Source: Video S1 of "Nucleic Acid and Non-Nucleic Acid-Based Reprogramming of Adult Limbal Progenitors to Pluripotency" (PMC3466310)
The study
The authors take progenitor cells from the limbal epithelium around the cornea of adult mice and try to reprogram them in two ways: with medium conditioned by mouse embryonic stem cells plus small-molecule inhibitors (non-nucleic-acid-based, "non-NAB"), or with a lentivirus carrying four transcription factors ("NAB"). They then test what the resulting cells can become.

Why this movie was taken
It belongs to the tests of differentiation in culture. Cells from the non-NAB method were made into embryoid bodies by hanging drop, plated on gelatin, and put through a cardiomyocyte differentiation protocol (48 h in 20% serum, then 15 days in 0.2% serum). Single panel, greyscale, apparently transmitted light; no fluorescent marker is described for this movie. The first frame is blank white, and black bars flank the image. No clock or scale bar is visible in the frames supplied; frame interval, scale, exact culture day and mouse strain (C57BL/6J or 129SvJ) are not stated for this movie. Many frames are repeats (about 201 distinct of 597).

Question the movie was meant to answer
What, if anything, do the cells in this culture do over time, where in the field, and with what timing?

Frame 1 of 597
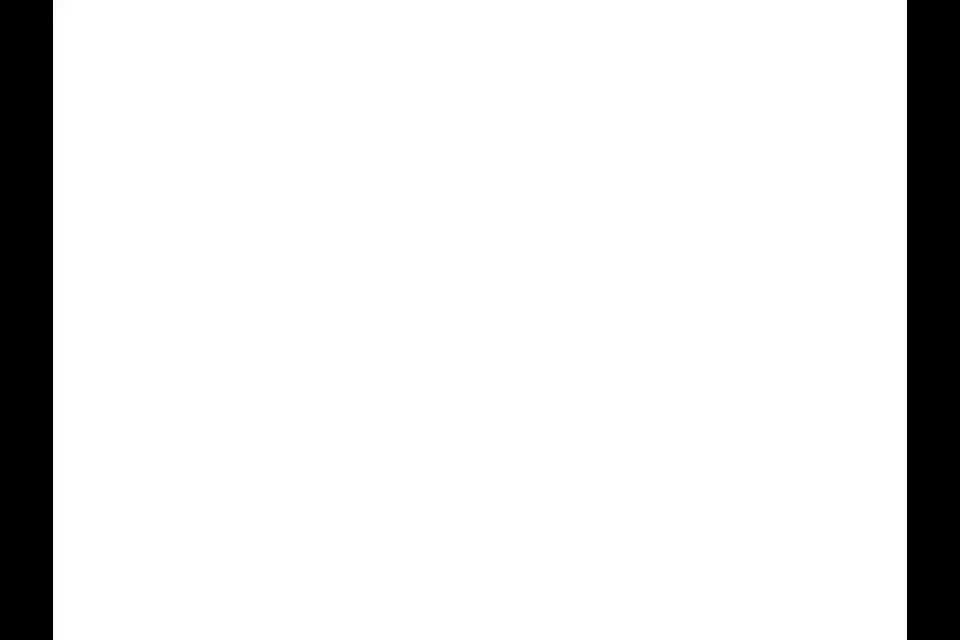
The culture under test descends from limbal epithelial progenitors, the cells at the rim of the adult mouse cornea that normally divide to replace corneal epithelium and have no part in making muscle. Here, factors secreted by embryonic stem cells, plus small-molecule inhibitors, were meant to loosen that epithelial identity. The cells were then gathered into embryoid bodies, where contact and local signalling can, in pluripotent cells, set off germ-layer formation, including mesoderm. Plated on gelatin, such bodies attach and spread into a mixed outgrowth, and the shift from high to low serum is intended to favour cardiac differentiation over proliferation.

A working cardiomyocyte would give itself away without a label. In embryonic stem cell cultures, immature cardiomyocytes depolarise spontaneously, calcium enters and is released from internal stores, and sarcomeres shorten; gap junctions spread the signal so that neighbours contract together. The test is therefore whether any cells shorten and relax repeatedly in place, and whether they do so in step, as opposed to crawling, drifting or being dragged by other cells.

The culture's present state is unknown: this opening frame is blank and shows no cells, so it supports neither quiescence nor contraction.

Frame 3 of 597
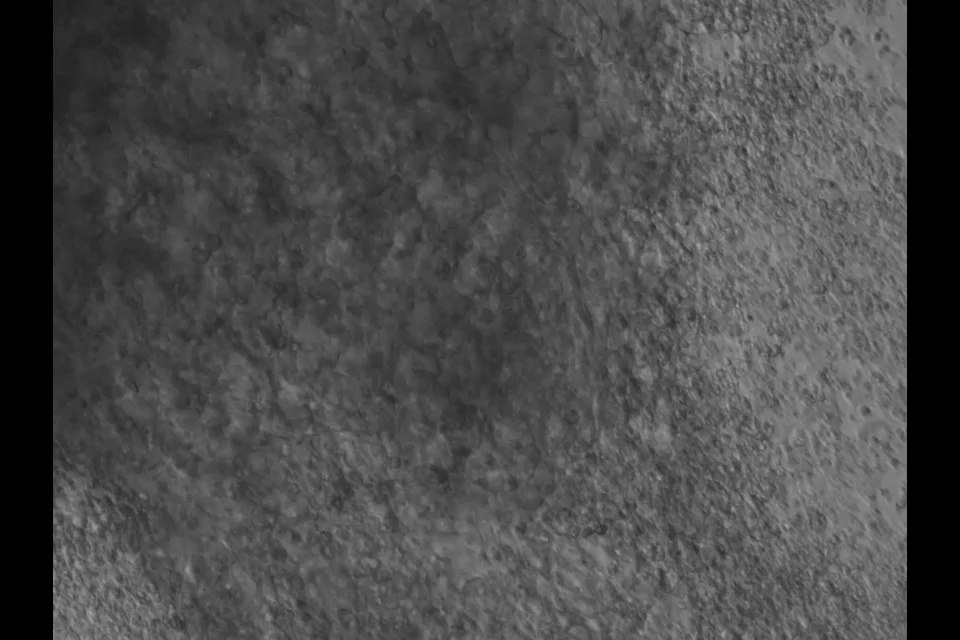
The plated culture has become a thick, crowded cell mass that thins into a spread outgrowth. This is what an embryoid body usually becomes after attaching to gelatin: its core stays multilayered while cells at the margin migrate and divide across the substrate. The core scatters and absorbs enough transmitted light to look dark and blur its cell borders, whereas small, rounded or short cells can be picked out individually in the surrounding sheet, with bare gaps at its far edge. Along the flank of the core, a few elongated, strand-like profiles run roughly parallel. They could be aligned muscle-like cells, fibroblast-like cells or folds under tension, and shape alone cannot decide.

No cell shortens or shifts between the first two images that show the culture. They may be repeats or fall within a resting phase, so this stillness does not argue against beating; it gives a reference position for judging later movement.

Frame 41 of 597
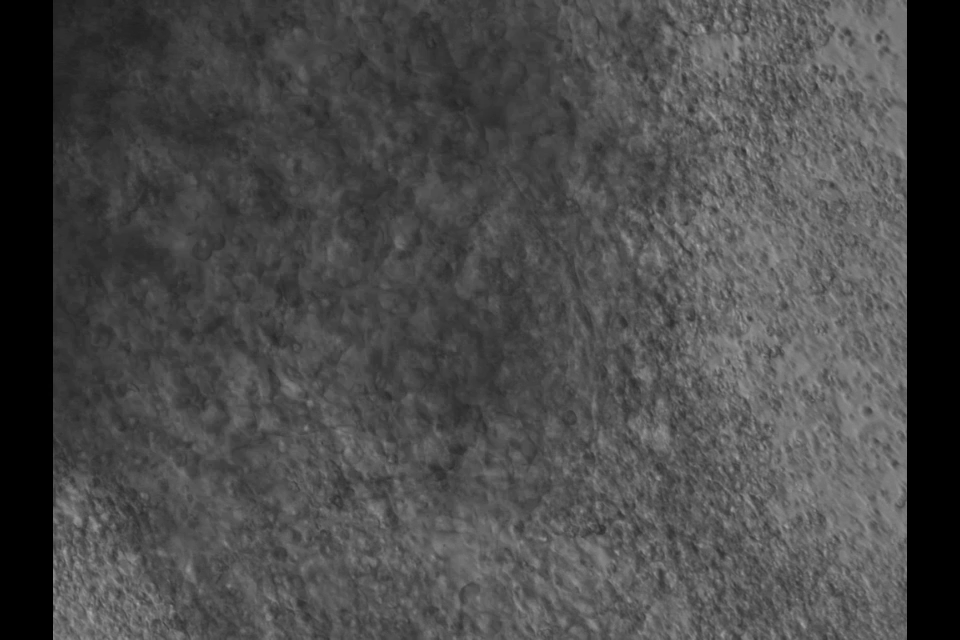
The thick core has now pulled on itself while the thin outgrowth stays still, the first large active contraction in this culture. The core had already stirred: an early faint twitch in its deeper part and lower rim, then a clearer one, near frame 29, confined to the side facing the outgrowth. In the last step, tissue from the lower rim, the deep side and the upper flank converges on the middle of the core, by up to about a third of a rounded cell's width. A pair of rounded cells is carried inward too, by less than the tissue below it. Stage drift would carry everything one way, and crawling cells would move individually and gradually. Sudden movement from several sides toward a shared interior instead fits cells shortening and dragging attached neighbours.

If these are cardiomyocytes, the likely cause is a calcium rise spreading through coupled cells and engaging sarcomeres, but neither is visible here. The earlier one-sided twitch suggests that the flank can shorten while the rest is quiet, or was caught late in a wider beat. The large pull has not released yet; its return and repetition would be stronger evidence of beating.

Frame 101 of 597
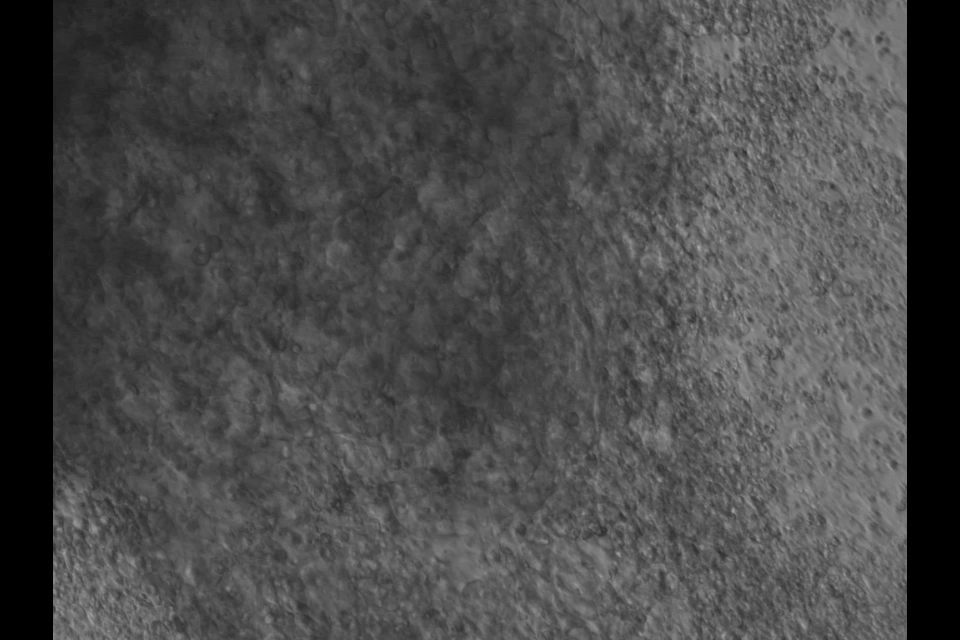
The thick core beats repeatedly, releasing its first large pull at once and then contracting four more times before resting in the current frame. The release is complete in the next image, within a small fraction of the pull. Further pulls follow near frames 50, 65, 77 and 98, and each again draws the lower rim, deep core and upper flank toward the middle. The rounded pair rides inward and back with each one, so the two cells are probably passengers attached to the active tissue. The cells of the thin outgrowth stay put, so the tissue is deforming locally.

Three of the four pulls occupy a single image, as brief all-or-none activation would. The last builds over two: the deep core and lower rim begin to move while the flank side is still quiet, then the whole core shortens. Activation may therefore have begun on the deep side and spread, although the flank could simply be slower to take up slack. In cardiomyocytes, relaxation follows when calcium is pumped back into stores and out of the cell, but nothing here reports calcium. Repeated return to one shape rules out passive recoil and settling. The pulls are unevenly spaced, three to seven images apart.

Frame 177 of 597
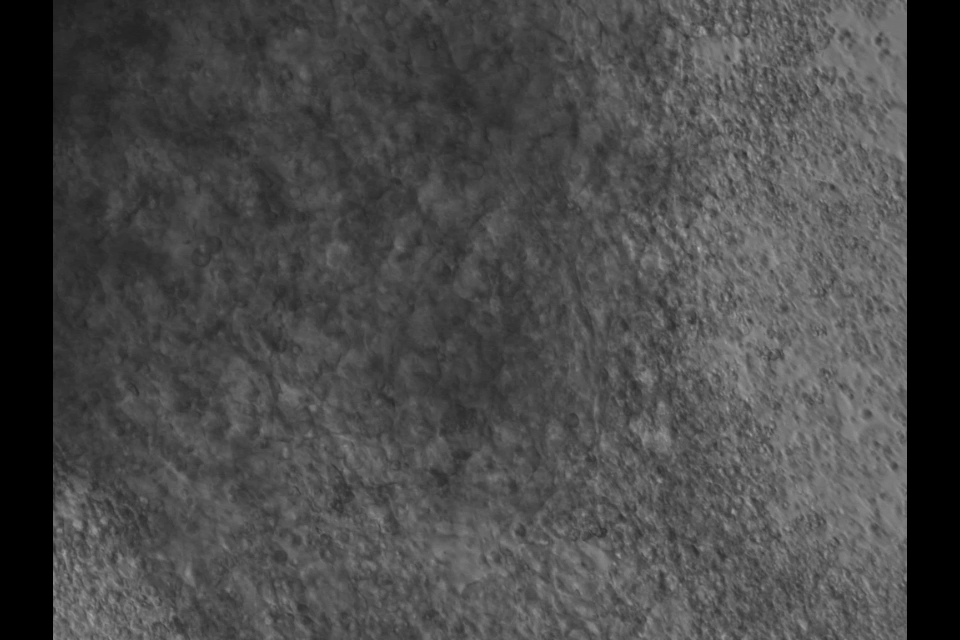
The thick core keeps beating, but more weakly, and different parts now move without the rest. A large pull comes first, near frame 113, and a smaller part of it is still present in the next image. A faint one follows near frame 149, in which the deep core and lower rim move first and the side facing the outgrowth moves in the next image, when the deep part is already back. Near frame 164 the flank side and middle of the core shorten strongly while the deep core and the rounded pair hardly move. The tissue then rests to the current frame, and the thin outgrowth holds still throughout.

The deep-then-flank order fits a contraction wave crossing the core, as gap junctions allow in cardiomyocytes. The pull restricted to the flank side may be the late part of such a wave, caught after the deep cells relaxed, or a separate group firing alone. One image per step cannot decide between them, and elastic lag in passive tissue could also delay the flank. Either way, the core is more than one block that moves as a unit. Recurrence supports a beating-type behaviour; it does not identify cardiomyocytes, since other muscle-like cells can twitch too.

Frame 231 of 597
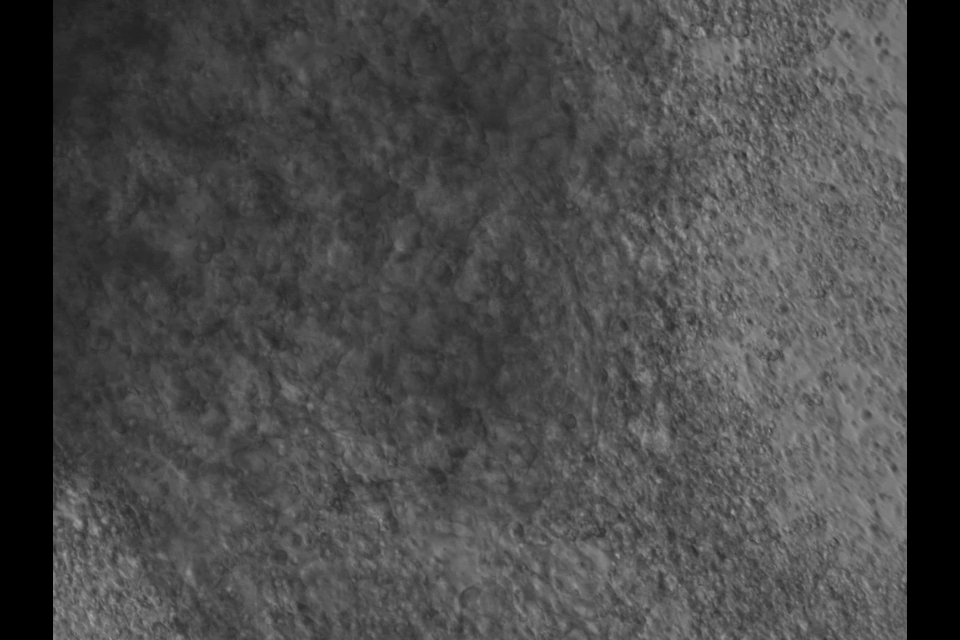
The thick core contracts twice and then begins a third, more sustained pull that is still held in the current frame. Near frames 185 and 197 the lower rim and deep core draw inward and recover within one image each, at moderate strength and with little extra movement on the side facing the outgrowth. The third pull builds over three successive images, and by now the tissue below the rounded pair has shifted by nearly a fifth of a rounded cell's width, with the pair carried a smaller distance toward the middle of the core. The thin outgrowth stays put, so stage drift does not explain the movements.

The two short pulls repeat almost the same pattern of displacement, so the same contractile group probably shortens against the same attachments each time. The slow rise of the third is unusual beside the one-image twitches. It could be a longer contraction, summation of closely spaced activations or successive beats caught at different phases, and this sampling cannot separate them. In coupled cardiomyocytes, gap junctions would spread the signal, but this movie shows neither the signal nor its source. The pull has not yet released.

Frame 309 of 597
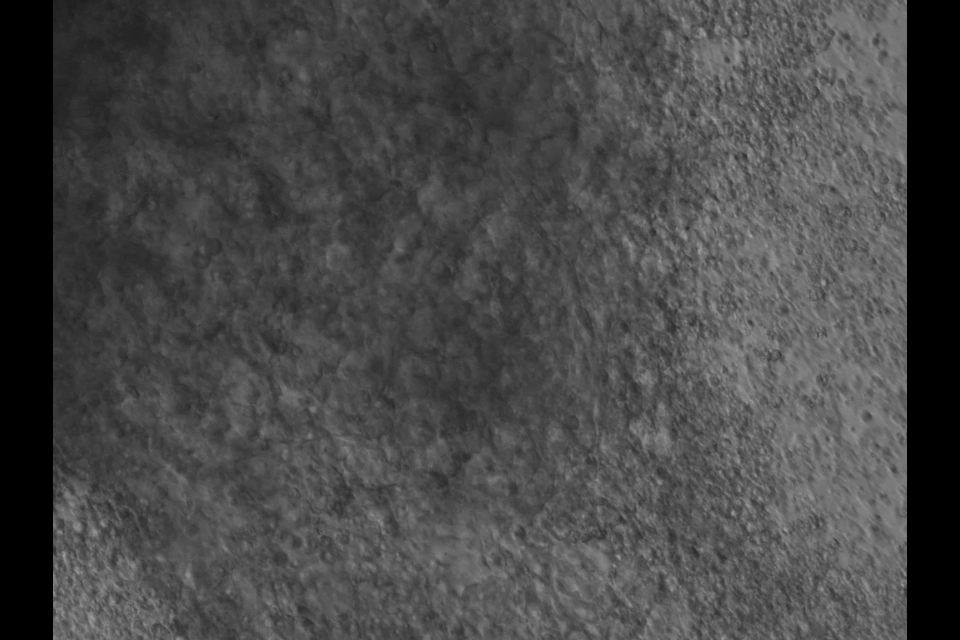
The thick core releases its slow pull completely, then beats at least three more times before ending the interval at rest. The release takes one image, much less than the rise. A strong core-wide pull follows only three images after the last peak, near frame 239, and reverses in the next image. A longer episode comes near frame 272: the deep core and lower rim start to move, then the middle and flank side shorten strongly, and in the third image the deep pattern is present again without the flank. A moderate pull near frame 290 completes the series, and the thin outgrowth stays still throughout.

The three-image episode could be two closely spaced beats, the first reaching the flank and the second not. In cardiomyocytes, cells that have just fired are briefly refractory, so an early second impulse can fail to spread; that is a guess here, since no voltage is recorded. Full recovery each time argues against slow remodelling or crawling, which should leave cells displaced. Stretched matrix and passive neighbours probably supply the return force.

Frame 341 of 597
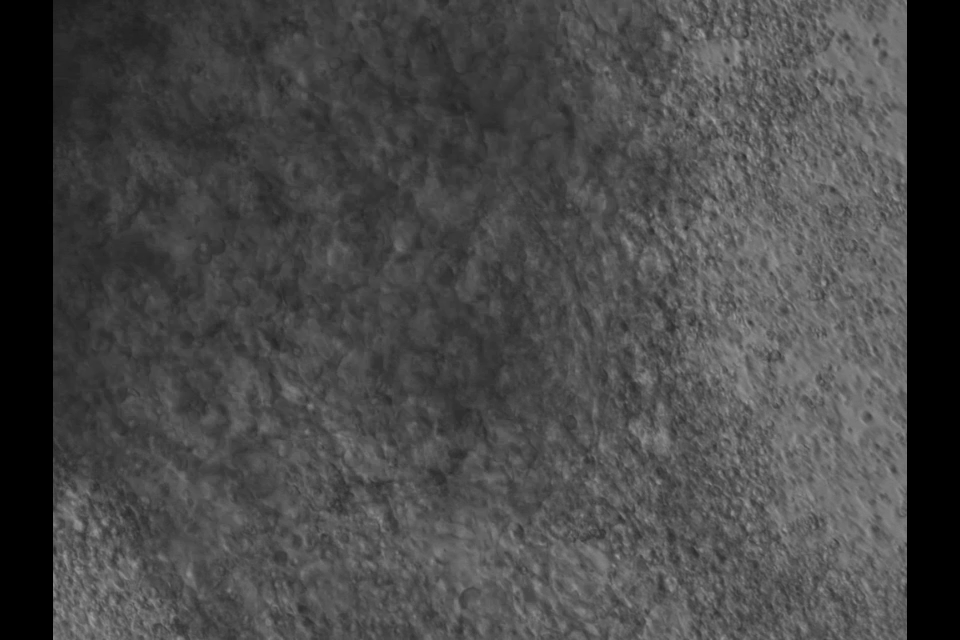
The thick core fires again, with one of its strongest contractions so far, after a long spell broken only by a weak twitch. The weak one, near frame 317, moves the deep core and lower rim slightly and reverses in one image. In the last step, the lower rim, deep core and upper flank all converge on the middle of the core, by up to about a third of a rounded cell's width, and the rounded pair is carried inward. Tissue through much of the core is compressed in the image plane, while a band just outside its lower rim is stretched. The thin outgrowth stays in place and in focus, so neither stage drift nor a field-wide focus change explains it.

Paired compression and stretch is what shortening cells produce when they are tied to passive tissue that cannot shorten with them. Because compression is widespread, either coupled cells are shortening together over a wide area, or several smaller groups fire in the same step. The weak twitch has the same direction as the strong one, so fewer cells or weaker activation of the same group could explain it, as could catching a beat near its start or end. Release has not been seen yet.

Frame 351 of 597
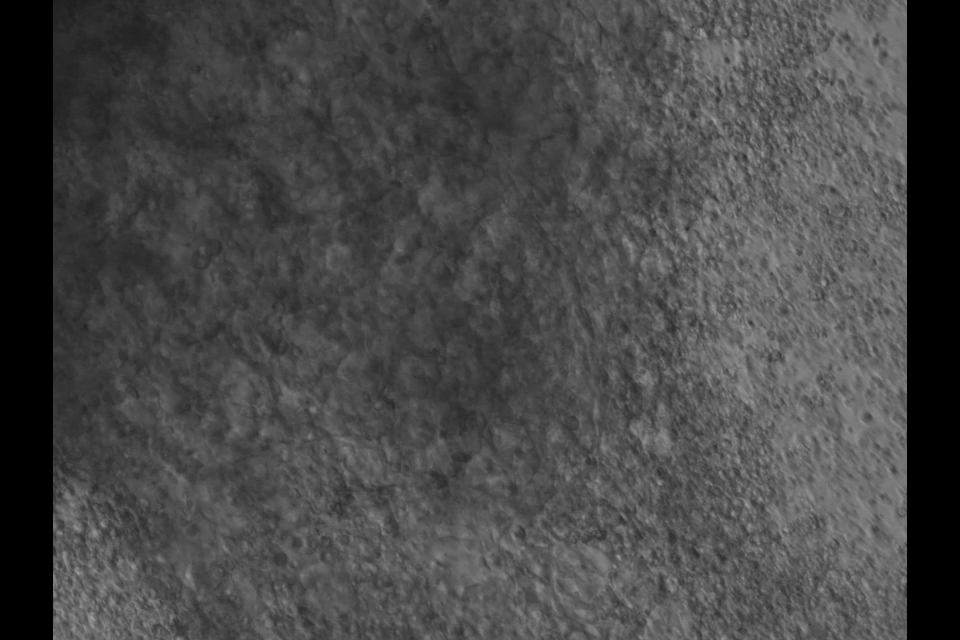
The thick core releases the pull it had just begun, so this contraction was a brief twitch, not a sustained squeeze. By the first image after the pull, the rounded pair and the bright streak of tissue below it have returned to their resting positions. The core and the thin outgrowth then hold still through the three successive images of this rest.

The upper and lower core recover within the same short step, so the disturbance ends together over a wide area. That would fit coupled cells switching off nearly in unison, but a smaller active group letting go of stretched passive tissue would look the same at this sampling. In cardiomyocytes, calcium reuptake and export would end the shortening; elastic matrix and neighbours probably supply the return force here. The pull is present in one image and absent from those on either side, so it lasted less than two image intervals.

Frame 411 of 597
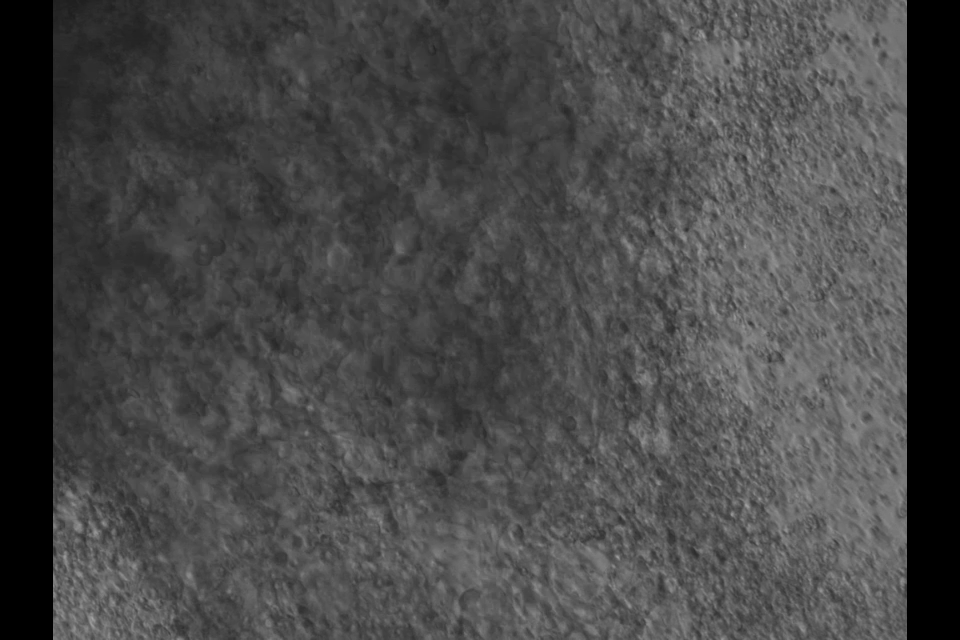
The thick core is beating briskly, with three clear contractions, a faint one and a fresh pull still held in the current frame. The clear ones come near frames 353, 380 and 392 and the faint one near 386. Each reverses by the next image, and the thin outgrowth stays still. Most draw the lower rim and deep core toward the middle, carrying the rounded pair and the bright tissue streak with them. The pull near frame 380 is different: the middle and flank side shorten strongly while the deep core contributes less.

A shared direction across most pulls suggests that the same contractile cells shorten against the same attachments, as a coupled cardiomyocyte group would after successive spontaneous depolarisations. The change in pattern near frame 380 suggests that the cells taking part, or the phase caught, vary from beat to beat. In immature coupled tissue this could come from a wandering pacemaker site or from conduction that sometimes fails; neither is visible here. Other twitching muscle cells remain possible. Gaps between the clear pulls range from four to nine images, so the observed beats are uneven, although some could have fallen between images. The latest pull has not yet released.

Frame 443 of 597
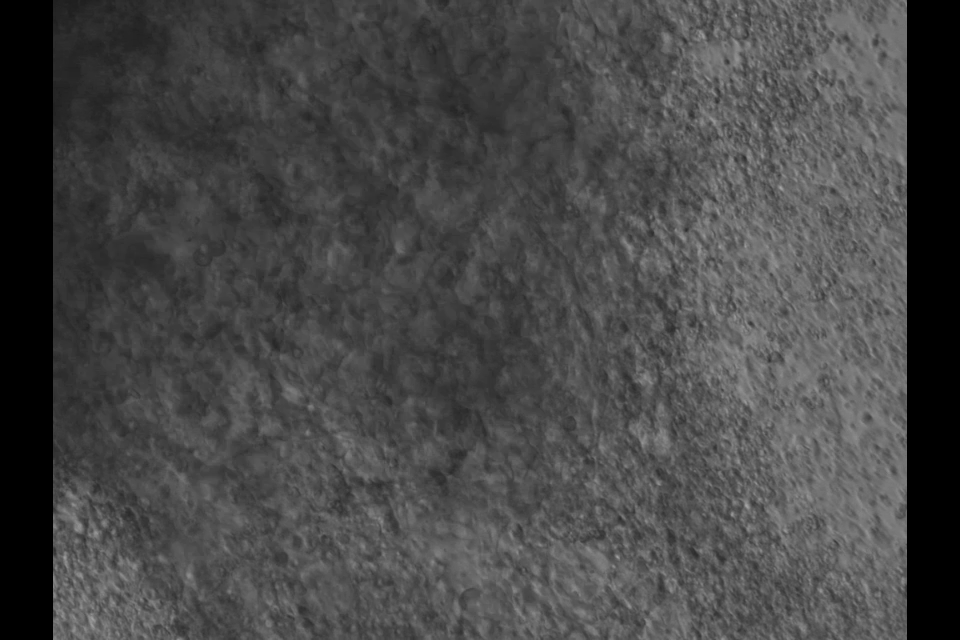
The thick core releases its last pull, rests, and contracts once more, so the same tissue has now completed another cycle and begun a new one. By the first image after the pull, the bright tissue streak and the rounded pair have settled back. This arrangement then holds, apart from one barely detectable stir of the deep core near frame 431, until the last image, when the lower rim, deep core and upper flank converge on the middle of the core and carry the streak and pair inward. The thin outgrowth stays still.

Both the release and the new pull are confined to single image steps, while rest fills most of the interval. That twitch-and-rest pattern fits cells driven by brief, all-or-none activation, such as spontaneous action potentials in immature cardiomyocytes; slow actomyosin tightening by fibroblast-like cells fits poorly. The matching direction suggests one contractile group working against fixed attachments. Cell identity remains unproven. The two large pulls are eleven images apart, longer than the gaps just before, so the observed beats are not evenly spaced. The new pull has not yet released.

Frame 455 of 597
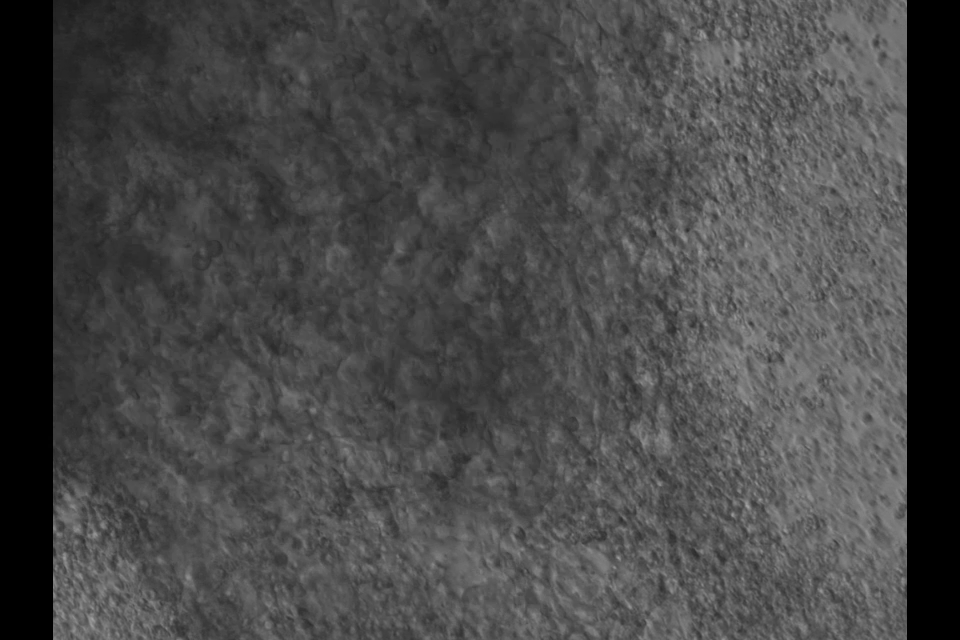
The thick core finishes one twitch, then completes another within this short interval, so its contractile cells recover quickly enough to fire again after only a brief rest. The rounded pair and the bright tissue streak first settle back from the middle of the core. They hold there for two images, shift inward once more, and have returned by the current frame, while the thin outgrowth stays still.

The second pull is as strong as the first and has nearly the same pattern, involving both the deep core and the side facing the outgrowth. The images differ in detail, so this is a new contraction and not a repeated picture. Equal strength after a short rest suggests that the cells had recovered their excitability and, if they are muscle, refilled their calcium stores, although neither is recorded. The same cells probably shorten against the same attachments, with elastic tissue restoring the resting shape. These pulls are three images apart, against eleven for the previous pair. If these are immature cardiomyocytes, their spontaneous firing may be irregular, though a beat falling between images could make it look so.

